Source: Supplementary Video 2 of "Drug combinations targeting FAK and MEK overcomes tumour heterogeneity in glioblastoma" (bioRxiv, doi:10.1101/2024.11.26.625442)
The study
The authors test drugs that block two kinases, FAK (inhibitor VS4718) and MEK (inhibitor trametinib), alone and together, on glioblastoma stem cells grown flat, as 3D spheroids and as tumours in mice.

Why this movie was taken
It is one of four time-lapse movies (Videos 1-4) of the 3D spheroid invasion assay. About 2000 cells per well form a single spheroid over 3-4 days, are overlaid with Matrigel (4 mg/ml), then treated. The assay's conditions are DMSO vehicle (0.1%), trametinib, VS4718 and the combination; the caption does not say which one this movie shows, nor the exact human glioblastoma line. Single panel, greyscale transmitted light (IncuCyte S3, Phase + Brightfield, 10x objective), no fluorescent marker. The methods give one image every 3 h over 12 days, but the movie has about 120 distinct frames, so its exact interval and time span are unsure. No clock, label or scale bar is visible in the frames supplied.

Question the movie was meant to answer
How do the spheroid core and the area of cells around it in the Matrigel change over time under this treatment, if at all?

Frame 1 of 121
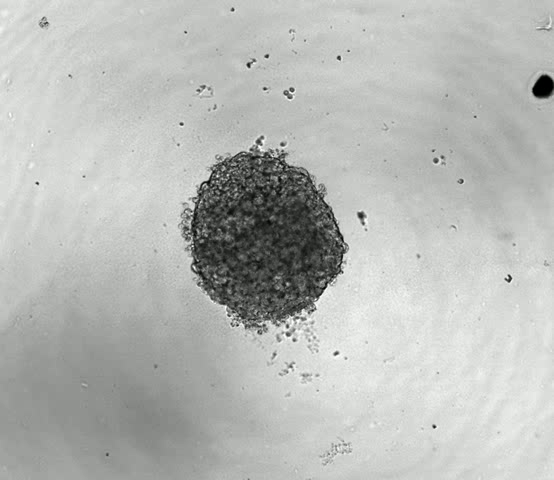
Glioblastoma cells that had about 3–4 days to aggregate have bound to one another, as such cells typically do through cadherins and self-made matrix, and now form a single compact spheroid. Its interior darkens because many cell layers scatter and absorb light, so darkness alone does not show that the core is dying, although oxygen and nutrients are known to fall toward the centre of such masses.

The Matrigel around it supplies laminin and collagen IV. In other work, integrins that grip these ligands activate FAK, which turns over adhesions and supports traction, while MEK drives ERK signalling for proliferation and motility. The pathways cross-talk, which is why blocking one or both is of interest; which treatment this spheroid received is not known.

At present the spheroid is at its pre-invasive baseline. A sharp, smooth boundary encloses most of it, and no elongated cells or strands reach into the gel. Small rounded cells and blebby bodies cling to parts of the rim and lie loose beside one pole. They are probably cells that never incorporated, or shed and dying ones, rather than invaders, since they lack protrusions. Outward spread from here would require cells to polarise, grip the matrix and leave their neighbours.

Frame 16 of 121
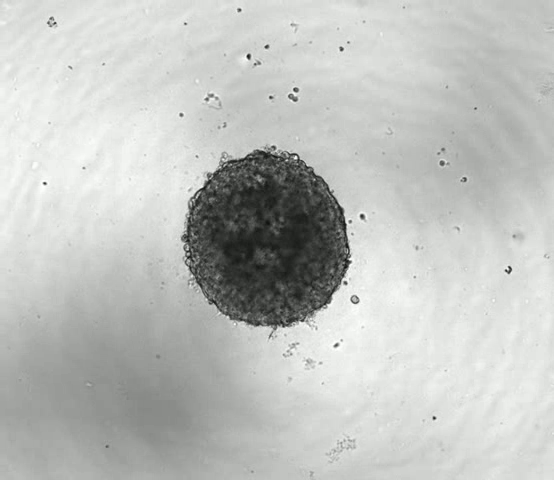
The spheroid tightens into a rounder mass while its rim cells make a first, short-lived attempt to enter the matrix. Its flattened flank fills out, and most loose cells at one pole disappear, either absorbed or dispersed. Cortical tension and cell–cell adhesion probably drive the rounding. After a slight initial shrinkage the mass widens, ending about 7% wider than at the start, which division probably feeds. The centre darkens against a paler rim, which fits tighter packing or greater depth and does not prove death.

Midway, rim cells extend fine, radial protrusions around much of the boundary, probably actin-based probes gripping laminin through integrins. A few thicken into spindle shapes, but most have withdrawn by now, leaving short remnants at the lower pole. One spindle cell leaves the rim, shortens step by step and now lies rounded just outside, suggesting it lost its grip. Protrusion was therefore possible, but not sustained. Drug action, weak anchorage or ordinary probing could explain this. Rounded bodies crowd the rim only for a moment at the height of the probing, so they are more likely loose cells coming briefly into view than a wave of shedding or invasion.

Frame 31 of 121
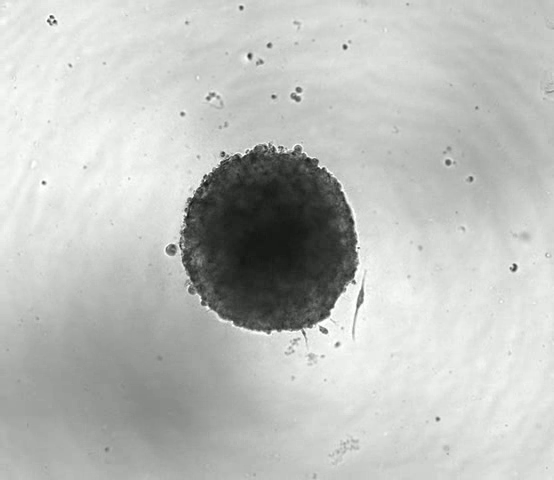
A few cells now grip the matrix for longer, while the spheroid itself swells without dispersing. The rounded cell outside the rim darkens, puts out several short arms, becomes three-pointed and finally stretches into a long bipolar spindle that persists. This corrects the earlier suggestion of failure: its rounding was a reversible pause, perhaps around division, though no daughter pair is visible. Choosing one axis from several arms probably reflects Rac-driven protrusion and integrin adhesion consolidating at two ends. It lies roughly parallel to the rim, so it has elongated more than advanced.

Near the lower pole, another rim cell extends a thin process, and a compact, tapered cell then sits just outside there, probably the same one detaching.

The mass widens by roughly 7%, consistent with continued proliferation, though loosening or flattening could contribute. Its centre darkens further, probably partly from added depth; focus shifts make this unreliable as evidence of death. Sparse escape alone cannot identify the treatment.

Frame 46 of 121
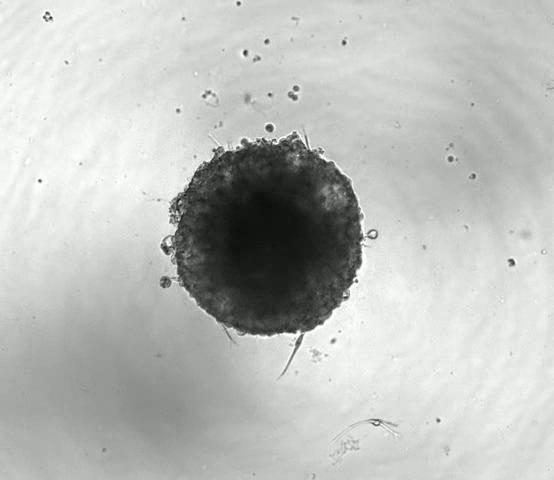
Single-cell invasion now moves outward, though the spheroid still holds together. The spindle that had lain along the rim turns its long process away from the mass and becomes tear-shaped. It probably then pulls its body forward, as glioma cells do elsewhere, where a leading process extends first and myosin II contraction brings the body after it [PMC5293275]. Its fastest advance ends in a compact, short-armed form. It then slows, spreads several arms and settles into a long, curved, branched shape, over half a spheroid diameter from the rim. Probably it is resampling the matrix for grip before its next step.

A second elongated cell appears beyond the opposite pole, after processes had emerged there, and later blurs, perhaps by moving in depth. Other rim processes mostly shorten or fade, but a stout spindle now extends from the lower pole. The rounded bodies at the flanks lack arms and may be shed, dying or dividing cells.

The mass widens by about 8%, consistent with continued growth. Adhesion and motility are therefore not abolished, whatever the treatment, but few cells sustain escape.

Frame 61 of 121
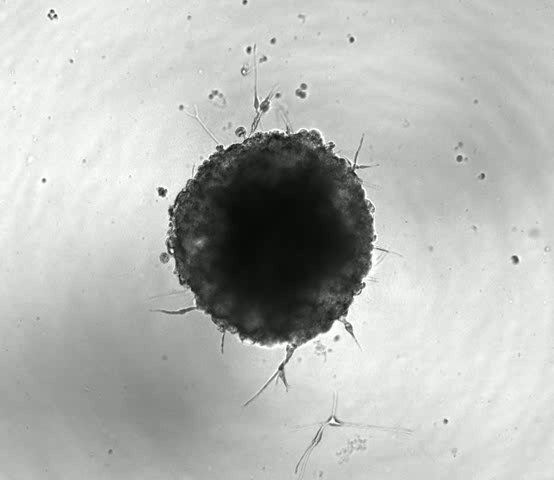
Invasion now recruits cells from around much of the rim, so the earlier picture of a few exceptional escapees no longer holds. At the upper pole, one cell sends out a long leading process and its body follows. Others then gather behind it on nearly the same path, perhaps using its adhesions or a loosened track, though division could also supply them. In the later half of the interval new spindles and forked processes emerge at the flanks.

At the lower pole, movement is not only outward. A forked rim cell next to the stout spindle breaks away, becomes boomerang-shaped, then shortens and moves sideways through the gel until it meets the spindle's shaft. There it puts out new arms, so the spindle becomes a branched strand of at least two cells. Cell–cell adhesion or simple contact guidance could hold it there.

The distant invader elongates, draws into a smooth sphere for a single frame, re-extends, then spreads radiating arms. Two bodies then pull apart, one three-pointed and one spindle-like. Division is the likeliest reading, although no cleavage furrow is resolved.

The core widens by roughly 7% while keeping a continuous edge, consistent with growth outpacing loss to the gel. Adhesion turnover and traction are evidently working in these cells, but the treatment remains unidentified.

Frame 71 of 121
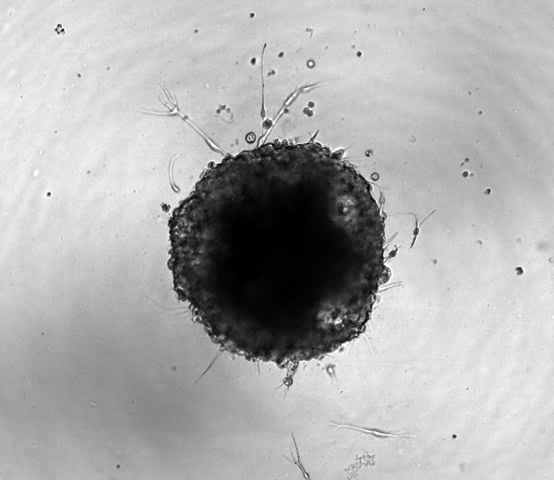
The invaders become more independent, while other rim cells pull back, so escape remains a balance of grip and release. The distant three-pointed body and its neighbour move apart early and then each change shape separately. They are therefore two cells, which fits the suggested division without proving it. One ends as a long bipolar spindle, the other as a branched one.

At the upper pole, one strand thickens and reaches farther out, while a neighbouring forked process becomes a stout arm with a fan of fine tips, probably actin-rich branches testing several matrix paths. A forked spindle on the flank comes loose from the rim, but shrinks to a small round body, so detachment alone is not successful invasion. Lower on that flank, a cell body slides out along a thin process, turns sharply at its tip and puts out new arms, with the bent process still trailing back to the rim. The lower strand instead shortens to a rounded-tipped stub, probably through lost adhesion or contraction.

The core widens by about 7%. Two patches near one flank transmit more light and persist, suggesting local thinning or loosening, though neither death nor a cavity is established.

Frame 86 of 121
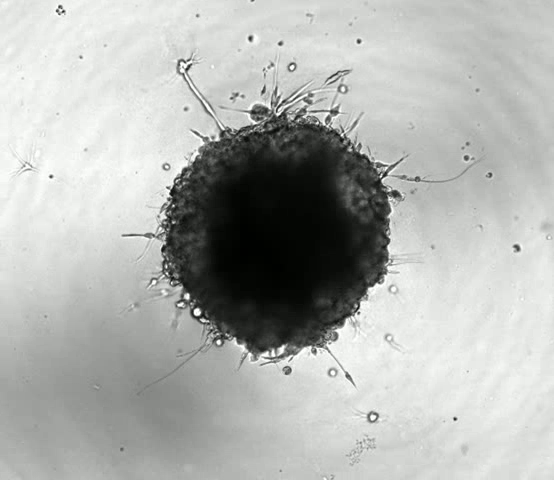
Outward migration now becomes multidirectional and partly collective, while the spheroid keeps its continuous edge. At the upper pole, one or two strands become a splayed brush of spindles, so cells probably follow paths that earlier invaders opened, though local division could contribute. Beside them, the stout arm's fan narrows to a fork, then a rounded swelling forms at its tip while a stalk still ties it to the rim. Probably a cell body has moved forward, with the rear yet to let go.

One flank cell breaks away by mid-interval, travels more than half a core diameter and spreads several arms as it goes. On the opposite flank, a rim cell grows a very long, curved process, but the invader that had turned at its tip there loses its tether, shortens and rounds up. The distant bipolar spindle likewise retracts into a lobed, then round, body and is only now regrowing fine arms; mitotic arrest, stress or lost grip could explain this, and no division is clear.

The core widens by about 5%. One of its two lighter patches has faded, weakening the idea of lasting thinning there. Bright rounded bodies gathering along the lower flank may be shed, dying or dividing cells.

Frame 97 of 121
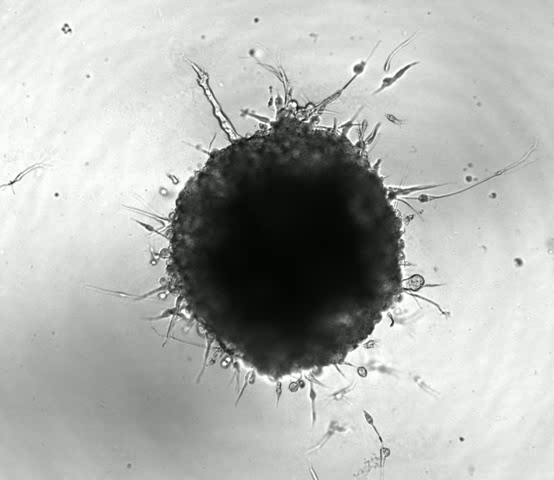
Invading cells now complete the step that was pending: letting go of the spheroid. At the upper pole, the brush holds until late in the interval, then resolves quickly. Spindles lie free beyond it, and another cell's rounded body sits far out on a stalk, while a neighbouring strand contracts at its base into a knot of rounded bodies. At the lower pole, the leading cell advances early, then a second body leaves the rim along the same strand. Both are now detached but joined by a thread, supporting the leader–follower idea.

The stout arm first re-fans and reaches farther out, then its fan narrows to one pointed tip and it begins to shorten. Its shaft becomes thick and beaded, so probably several cells occupy it, not one with a trailing rear as I suggested. A smaller process beside it also extends and then pulls back. The long curved process on the flank lengthens while its body stays put, so protrusion alone does not move a cell.

The rounded distant cell re-elongates and moves, making lasting arrest unlikely. The core gains about 9% in projected area, at least as fast as before and mostly along its pole-to-pole axis, so escape is not yet visibly eroding its growth.

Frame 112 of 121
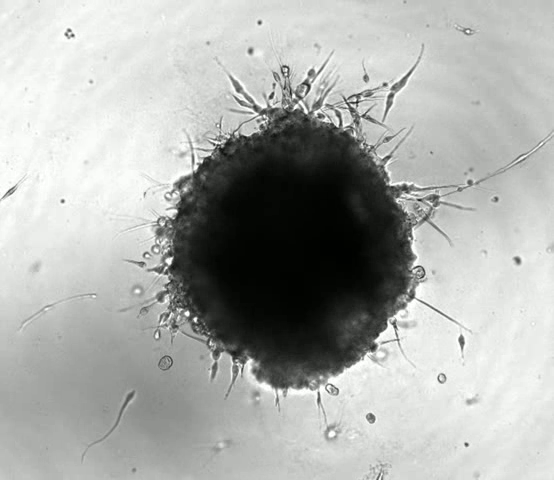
The spheroid keeps releasing invaders, but one of its largest outgrowths fails, so even a multicellular strand can be reversed. The stout arm shortens steadily from early in the interval, thickens into a beaded stub, then merges with the rim. Its tip probably lost grip while contraction and cell–cell adhesion pulled its cells home.

Elsewhere, escape succeeds. On the opposite flank from the long-process cell, a spindle stretches and breaks clear by mid-interval, its long thin process pointing outward and its rounded body following; nearby, a curved, slender cell also comes free. At the upper pole, the stalked round cell lets go early and links end to end with a free spindle, while another spindle migrates far away. New spindles rebuild the brush behind them, implying continued recruitment or local division. Along the long curved process, a swelling now lies far out, suggesting that its cell body is finally following.

At the lower pole, the thread joining leader and follower parts early. The leader keeps moving out, but the follower rounds up near where it was left and stays round, probably stalled, dying or arrested. The core widens about 4% but lengthens about 9% pole to pole, consistent with uneven growth.

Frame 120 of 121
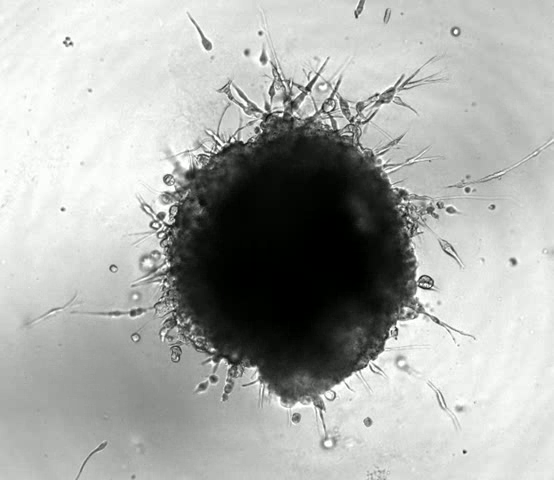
Escape now outpaces retreat around much of the rim. At the upper pole, several spindles stretch outward and break free quickly in the later half of the interval. The longest parts along its shaft, leaving a spindle-shaped remnant, probably a follower cell, still rooted at the rim beside a forked neighbour. Such sudden parting fits adhesions or cell–cell contacts failing under tension. The large free spindle beside them turns back into line with a strand, which ends in a fan of tips, so detachment does not guarantee solitary travel. The long-process cell now has its tail clear of the rim, confirming that its body followed. On the opposite flank, a beaded strand grows out early and persists.

One isolated round cell near the lower pole sprouts arms, forks, and becomes one long refractile spindle, so its rounding was neither death nor, visibly, division. Another round cell close by stays round throughout. Nearby rim strands lengthen, then shorten into rounded beads.

The core widens only about 2%, its slowest relative growth so far, and does not regress. Invasion thus remains active, though this alone cannot identify the treatment.

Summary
Glioblastoma cells in this spheroid balance cohesion against grip on the Matrigel, and over the movie grip increasingly wins at the rim while the mass keeps growing. True elapsed time is uncertain, so I give frames. At frame 1 the mass is compact and non-invasive. By frame 16 it has rounded, and most of its first fine protrusions have withdrawn. A lone spindle persists at frame 31 and moves outward by frame 46. Around frame 61 recruitment spreads around the rim. From frames 71 to 97 strands, brushes and free cells appear, and by frame 120 cells escape in many directions.

Successful invaders extend a process, anchor, draw the body forward and release the rear, probably through actin, integrins and myosin II. Many stall, round up or retract, and some free cells rejoin strands. The core widens by about 60% between frames 1 and 120, consistent with proliferation outpacing loss, though flattening could contribute. Its darkening reflects depth at least partly and cannot establish necrosis.

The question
Largely answered for this spheroid. Apart from a slight early tightening, the core enlarges throughout: its width rises about 12% by frame 31, 40% by frame 71 and 60% by frame 120, and its projected area grows roughly 2.7-fold, with relative growth slowing after frame 71. The invaded zone is absent at frame 1, sparse at frame 31, patchy at frame 71 and present around most of the rim at frames 97 and 120. Invaders reach the field edge, so late spread is underestimated.

Neither growth nor invasion is abolished, but both look restrained beside the paper's other spheroids. The core in Video 1 grows about 4.6-fold in area, with dense invasion, as an untreated spheroid might. Videos 1 and 3 carry far more invading cells throughout, and Video 4 also does until about frame 86. Video 4's core barely grows and its invasion later declines, which matches the paper's description of the combination. This movie is therefore unlikely to show the combination, and its late, sparse invasion argues against vehicle. A single drug fits best. FAK inhibition is my guess: loss of FAK activity reduces 3D invasion in other cells [PMC5311912], whereas trametinib mainly blocks glioblastoma proliferation and can increase invasion [PMC7198577]. One unlabelled spheroid per movie cannot settle this.

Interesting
First, invaders round up, then re-extend, and once two cells clearly follow (frames 53–62). Another round cell re-extends as a single spindle (frames 114–120), and one stays round from about frame 101 to the end. Rounding may thus mean division, a pause or failure. I am confident that rounding is reversible, moderately that some cells divide. Nuclear and FUCCI cell-cycle reporters with faster imaging would test this.

Second, the stout multicellular arm grew, began shortening shortly before frame 97, then merged back into the rim by frame 112. Cohesion and contraction may recapture invaders once tip grip fails. The retraction is clear; its cause is a guess. Laser-cutting the tip, imaging adhesions, and blocking myosin II or cadherins would separate the explanations.

Third, the upper pole repeatedly produced followers and rebuilt its brush (frames 61–120), and free cells docked onto other cells (frames 54–58 and 100–104). Early invaders may open or mark tracks or attract others, or this site may hold more motile cells or softer gel. I am confident of the recurrence and the docking, unsure of the mechanism. Mosaic cell labels, labelled matrix, protease inhibition and ablation of leaders would test it.

